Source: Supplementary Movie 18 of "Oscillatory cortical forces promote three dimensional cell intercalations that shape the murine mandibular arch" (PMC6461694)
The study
The authors image live, intact mouse embryos at about the 19 to 21 somite stage and ask how cell behaviours and forces relate to the shaping of the mandibular arch, which has a core of mesenchyme covered by a single-layered epithelium.

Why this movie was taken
It belongs to the description of a knock-in vinculin tension sensor (conditional, at the Rosa26 locus). The sensor is FRET-based: the fluorescence lifetime of its donor, mTFP1, is longer when vinculin bears more force. The frames appear to show arch epithelial cells in grey, with one cell's cortex outlined as the region of interest and its pixels coloured by lifetime; the colour key is not visible in the frames seen. Single panel, laser scanning confocal lifetime imaging, 40x water objective. The printed clock runs from 00:00:00 to 00:20:00, with 2 min between frames. The scale bar is cropped. Not certain: the full legend was not available, so the region of the arch and the exact strain (probably full-length sensor, untreated) are inferred.

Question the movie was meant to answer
Where in the cells is the sensor seen, and what does the lifetime signal along one cell's cortex do over time?

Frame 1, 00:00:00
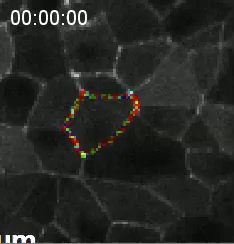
The epithelium covering the mandibular arch is a single sheet of polygonal cells, each pulling on its neighbours through adherens junctions. From work in other epithelia, actomyosin tension opens α-catenin, which recruits vinculin; vinculin's head then binds the junction and its tail binds actin, so it carries part of the load. The sensor carries a donor-acceptor pair within vinculin: force separates the two, FRET falls, and mTFP1's lifetime lengthens. Following one cell's cortex every 2 min for 20 min asks whether that load is steady or fluctuates as the cell's edges remodel.

At the start the sheet is intact and closely packed, and the sensor concentrates along cell-cell borders. It is unevenly distributed, strongest at several vertices and some short junctions and faint along others. Tagged vinculin is likewise enriched at three-cell vertices in the mouse cranial neural plate, where higher tension is predicted (PMC12767355), though abundance alone does not measure force. A weaker, diffuse signal fills the cytoplasm and differs between cells, probably an unbound pool plus variable expression.

The outlined cell is an irregular pentagon whose cortex reads fairly uniformly: one lifetime class takes about two thirds of it, and about nine tenths of its short, sensor-rich edge. A second class is scattered among it, most on the top edge. Vinculin load may therefore be similar around most of the cell, with small patches that could be real or come from few photons. Without a key I cannot say whether the leading class means more force or less.

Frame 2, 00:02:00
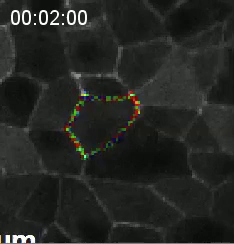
The cell holds its shape and all its neighbours while the lifetime pattern on its cortex partly rearranges, so any change in vinculin load happens without a junction being lost or gained. Its corners move by about a pixel, and nearby cells shift similarly.

The class that led at the start retreats from about two thirds of the cortex to about half. It is lost from the vertex at one end of the top edge and takes a smaller share of the lower-left edge and the long edge. The short, sensor-rich edge opposite still carries it over about four fifths of its length, and its stronger signal probably makes its lifetimes more reliable.

Elsewhere, actomyosin pulls can change this fast: basal myosin in Drosophila follicle cells cycles about every 7 min (PMC5865161), so real load could redistribute in 2 min. Photon noise could equally reshuffle the dim edges, and one interval cannot separate the two. The sensor itself stays junctional, still enriched at the same neighbouring borders and vertices.

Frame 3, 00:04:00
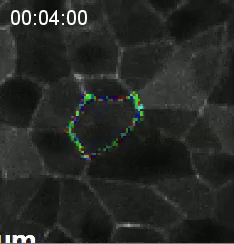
The cell's vinculin load may now be changing around the whole cortex rather than patch by patch. The lifetime class that led until now falls from about half of the cortex to about one seventh, receding on every edge, and another takes over more than half; only the top edge remains mixed. The short, sensor-rich edge, which held its class at 2 min, switches along with the rest. Because that edge is rich in sensor and the others change in the same sense, independent pixel noise explains the switch poorly, though a small focus or outline shift could contribute. Without the key I cannot say whether load rose or fell.

The cell keeps its neighbours and roughly its shape, moving slightly along with them. If the change is real, actomyosin tension or vinculin engagement probably altered without the edges visibly shortening, as when opposing pulls nearly balance. The sensor stays junctional, and one short border below, already among the brightest at the start, brightens further along its middle, a local accumulation of vinculin.

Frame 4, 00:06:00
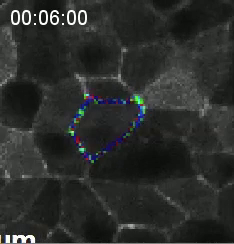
The cell's vinculin load appears to shift again around most of the cortex, while one corner resists the change. The lifetime class prominent along the lower-left and long edges at 4 min has shrunk to scattered patches, and a different class now runs along those edges, much of the top edge and the lower part of the short, sensor-rich edge. That edge's upper vertex largely keeps its earlier class. A coordinated shift is harder to explain by independent pixel noise, and could reflect a change in actomyosin pull or vinculin engagement. However, cytoplasmic signal also looks stronger in several neighbours, so a focus change could have altered how much cytoplasmic sensor is mixed into the cortical reading. The direction of any force change remains unknown.

The cell keeps its neighbours and its pentagonal form, drifting slightly with the sheet. The short border below remains enriched near its middle, supporting a local sensor accumulation that lasts at least 2 min.

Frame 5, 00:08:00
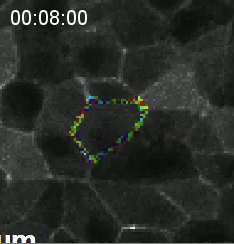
The cell's vinculin load reading swings back around most of the cortex, so the signal looks more like fluctuation than a steady rise or fall. The lifetime class that covered about three fifths at 6 min drops to one fifth, and the class that led at 4 min returns to more than half, most strongly on the long edge and the short, sensor-rich edge. The upper vertex of the short edge, which resisted the last change, now contains several classes, so it is no fixed site of load.

Pulsing actomyosin or vinculin turnover could produce such swings. Independent photon noise could not easily move so many edges together. Cytoplasmic signal in the brightest neighbours has dimmed only slightly and stays above its 4 min level, so cytoplasmic sensor mixed into the cortical reading explains the return poorly, although a lifetime offset shared by the whole image remains possible because only one cell is coloured.

The cell keeps its neighbours and pentagonal form, with only a slight drift shared by nearby junctions. On the short border below, the sensor is now more sharply concentrated near the middle. This shows enrichment there, but not the force per molecule.

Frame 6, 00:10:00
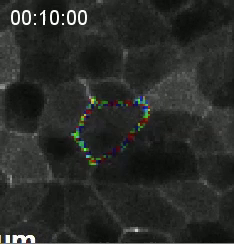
The cell's vinculin load reading now changes in opposite senses at different sites, with only a modest shift in the cortex as a whole: no class holds more than about two fifths of it. The two vertices ending the top edge largely exchange lifetime classes. The class that filled about two thirds of the long edge at 8 min gives way there to others, yet it gains on the lower-left edge. After the whole-cortex swings of the last three intervals, edges seem to be changing on their own. Load passing between vertices as actomyosin pulls vary could produce the exchange, but so could photon noise or a slightly different sampling of each vertex by the outline. No vertex has kept one class throughout.

The cell keeps its neighbours and pentagonal form, and its drift is shared by the sheet. Sensor signal has faded along several nearby borders, including those of the small cell above; a small focus change is as likely as vinculin leaving them. The focus on the short border below, enriched since the start, persists, so local vinculin enrichment outlasts the lifetime patterns seen on the outlined cortex.

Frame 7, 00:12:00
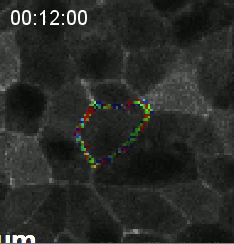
The cell's vinculin load reading keeps changing edge by edge while its overall mix stays the same: the three lifetime classes hold the same shares of the cortex as at 10 min. The upper-left edge, mixed at 10 min, now carries one class over about two thirds of its length, in a run beside its upper vertex. The long edge changes the opposite way, losing about half of that class and gaining another, and the vertex joining the top and short edges becomes mixed. Edges changing in opposite senses would suit local actomyosin pulses or vinculin turnover, and a run of matching pixels is less expected from photon noise alone. But no run has yet outlasted a few minutes, so local force change is not established.

The cell keeps its neighbours, and its small displacement is shared by the sheet. The small cell above keeps the fainter borders it had at 10 min, so focus and vinculin loss remain open there. Dark, rounded zones, probably nuclei excluding the sensor, are strong in several neighbours, which favours a plane still somewhat deep. The enrichment on the short border below persists, though its peak is now weaker.

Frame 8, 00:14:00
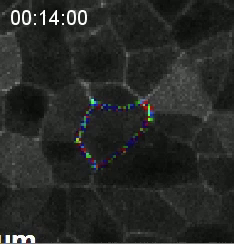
The cell's vinculin load reading shifts around much of the cortex again, after two intervals in which edges changed separately. The lifetime class that led at 6 min rises from about a quarter to nearly half of the cortex, gaining on every edge: it takes about half of the top, long and upper-left edges and about a third of the others. It replaces the matched run on the upper-left edge, which has lasted less than one interval. Because several edges gain the same class, independent photon noise is a poor explanation; a brief rise or fall in actomyosin pull could do it, and so could a lifetime offset shared by the image. Neighbours' cytoplasm has not brightened this time, unlike at 6 min, so extra cytoplasmic sensor in the reading is less likely.

The cell keeps its neighbours. The edge shared with the small cell above bows a little more into it, and the left corner sits slightly lower, as does a nearby junction, so this is probably a small sheet movement or focus tilt rather than contraction.

The sensor peak on the short border below is gone, leaving a faint, more even line. Other borders across that part of the sheet dim as well, so uneven focus is a likelier cause than vinculin dispersing, and I cannot say whether the enrichment ended.

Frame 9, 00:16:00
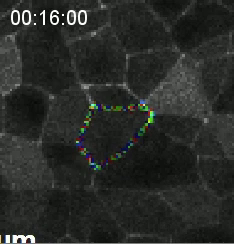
The cell's vinculin load reading swings back again over most of the cortex: the lifetime class that had risen to nearly half at 14 min falls to under a third, and another rises from about a quarter to half. The change runs along the top edge, the short edge, the upper-left edge and the upper part of the long edge. The lower-left edge does not follow, keeping or slightly gaining the receding class. Several edges moving together are hard to credit to independent noise, but the swing has again lasted only one interval, so no lasting force change is shown.

The edge shared with the small cell above straightens, but this is not clear evidence of higher tension. At 14 min it bowed into the outlined cell; now its ends, mainly the left one, have moved down to meet its middle. Stronger pull along that edge or a changed pressure balance between the two cells could flatten it, but the displacement is only about a pixel, so drift, focus or outline placement could account for it.

The cell keeps its neighbours. Borders of the small cell sharpen while those lower in the sheet fade further, supporting uneven focus over vinculin loss. The former enrichment on the short border below remains unresolved.

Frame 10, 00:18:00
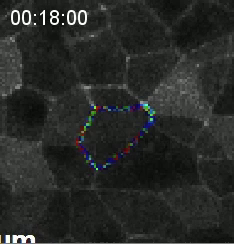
The cell's vinculin load reading shifts around most of the cortex once more. The lifetime class that led at 6 min and rose again at 14 min now covers more than half, up from under a third, and leads the top, short, long and lower-left edges; on the short, sensor-rich edge it takes nearly three quarters. Only the upper-left edge stays apart, holding the class that led at 16 min over about half its length. So this class has now risen three times and receded twice, always within a few minutes. That suits vinculin load pulsing over most of a cell's cortex, but three rises, 8 and then 4 min apart and sampled every 2 min, do not establish a rhythm, and a lifetime offset shared by the image would look similar.

Neighbours' cytoplasm is no brighter than at 16 min, so cytoplasmic mixing does not readily explain this rise. The edge shared with the small cell stays nearly straight, so its flattening has lasted 2 min, yet its lifetime classes have changed meanwhile. Shape and load reading therefore show no simple link here. The cell keeps its neighbours and drifts slightly with the sheet.

Sensor along the small cell's upper border looks broader and less sharp, probably from focus. The short border below is faintly continuous, with no return of its earlier enrichment.

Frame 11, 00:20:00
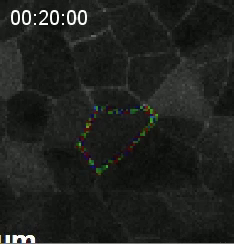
The cell's vinculin load reading swings back around most of the cortex, though this last change is the hardest to credit to force. The lifetime class that covered more than half at 18 min falls to under a fifth, receding on all five edges. Another takes about half of the cortex, including both ends of the long edge and the lowest vertex, while the upper-left edge changes to a third class. Sensor signal also falls by about a quarter in the brightest neighbours' cytoplasm and along the small cell's borders, although some borders farther up stay crisp. Steady bleaching fits poorly, since that cytoplasm was brighter at 18 min than at the start; a focus change, perhaps toward or past the surface as the dark nuclear zones also fade, probably left fewer photons and noisier lifetimes.

The edge shared with the small cell bows slightly inward again, so its flattening was not lasting and needs no tension explanation.

Over 20 min the cell keeps its neighbours, its form and, within measurement error, its area, and the sensor stays enriched at junctions. Its cortical lifetimes swing repeatedly, with one class peaking at 6, 14 and 18 min, without a sustained trend or fixed loaded site. Pulsing vinculin load would explain this, but only a force-insensitive control could exclude a shared lifetime offset.

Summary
The mandibular arch epithelium is a sheet in which each cell pulls on its neighbours through adherens junctions. In other epithelia, actomyosin tension opens α-catenin, vinculin binds it and actin, and so vinculin carries part of the load; stretching the sensor lowers FRET and lengthens mTFP1's lifetime. Here the sensor marks cell borders and many vertices from the start, above a weaker cytoplasmic pool.

The outlined cell keeps its neighbours, pentagonal form and area (within about 4%) for 20 min while the sheet drifts. Its cortical lifetimes change much faster. One class covers about 68% of the cortex at 0 min and 14% by 4 min. Another covers 62% at 6 min, 20 to 27% from 8 to 12 min, 47% at 14 min, 29% at 16 min, 56% at 18 min and 18% at 20 min. Most edges join each swing; between 8 and 12 min edges change separately. After the first interval, single places on the cortex keep their class no more often than chance. The flattening of the edge shared with the small cell at 16 to 18 min reverses by 20 min.

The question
The movie answers this partly. Localisation is clear: the sensor is enriched at cell borders, unevenly and often at vertices, with diffuse cytoplasmic signal (best at 0 and 16 min). Along the outlined cortex the lifetime signal is patchy but also swings over most of the cell within 2 min, without a lasting trend or fixed site. Compare 6 with 8 min and 18 with 20 min. Independent pixel noise does not explain edges changing together, so pulsed contractility or vinculin engagement is plausible. Three peaks, 8 and then 4 min apart, do not establish a period; for scale, basal myosin in Drosophila follicle cells cycles about every 7 min (PMC5865161). Without the key the direction of force is unknown. Without a force-insensitive control or other coloured cells, pulsing load cannot be separated from a lifetime offset shared by the image, focus change, or dimming, which is marked at 20 min.

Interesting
1. The small cell above the outlined one keeps a small outline and comparatively sensor-rich borders throughout. It may be entering or leaving the surface, or intercalating, with its apex under load. Low confidence, since its size barely changes; hour-long volumetric imaging with membrane and myosin markers would test it.

2. Cytoplasmic sensor differs persistently between neighbours; the bright cell at the outlined cell's upper corner stays bright from 0 to 20 min. The difference is fairly certain, its cause is not: expression, junctional recruitment or cell depth could explain it. Compare total sensor with endogenous vinculin and a uniform cytoplasmic marker through the full cell height.

3. Rounded sensor-poor zones, probably nuclei, are visible in some cells from the start, strongest from 6 to 12 min in the cell beside the outlined one, and fade by 18 to 20 min, so the focal plane probably moves deeper and then back. The lifetime swings do not follow this: the class that peaks at 6 min is low at 8 to 12 min, when those zones are still dark, and peaks again at 18 min, when they have faded. Depth alone is therefore an unlikely cause. Moderate confidence; a nuclear marker with lifetime stacks, beside a tailless sensor, would show whether lifetime varies with depth or force.

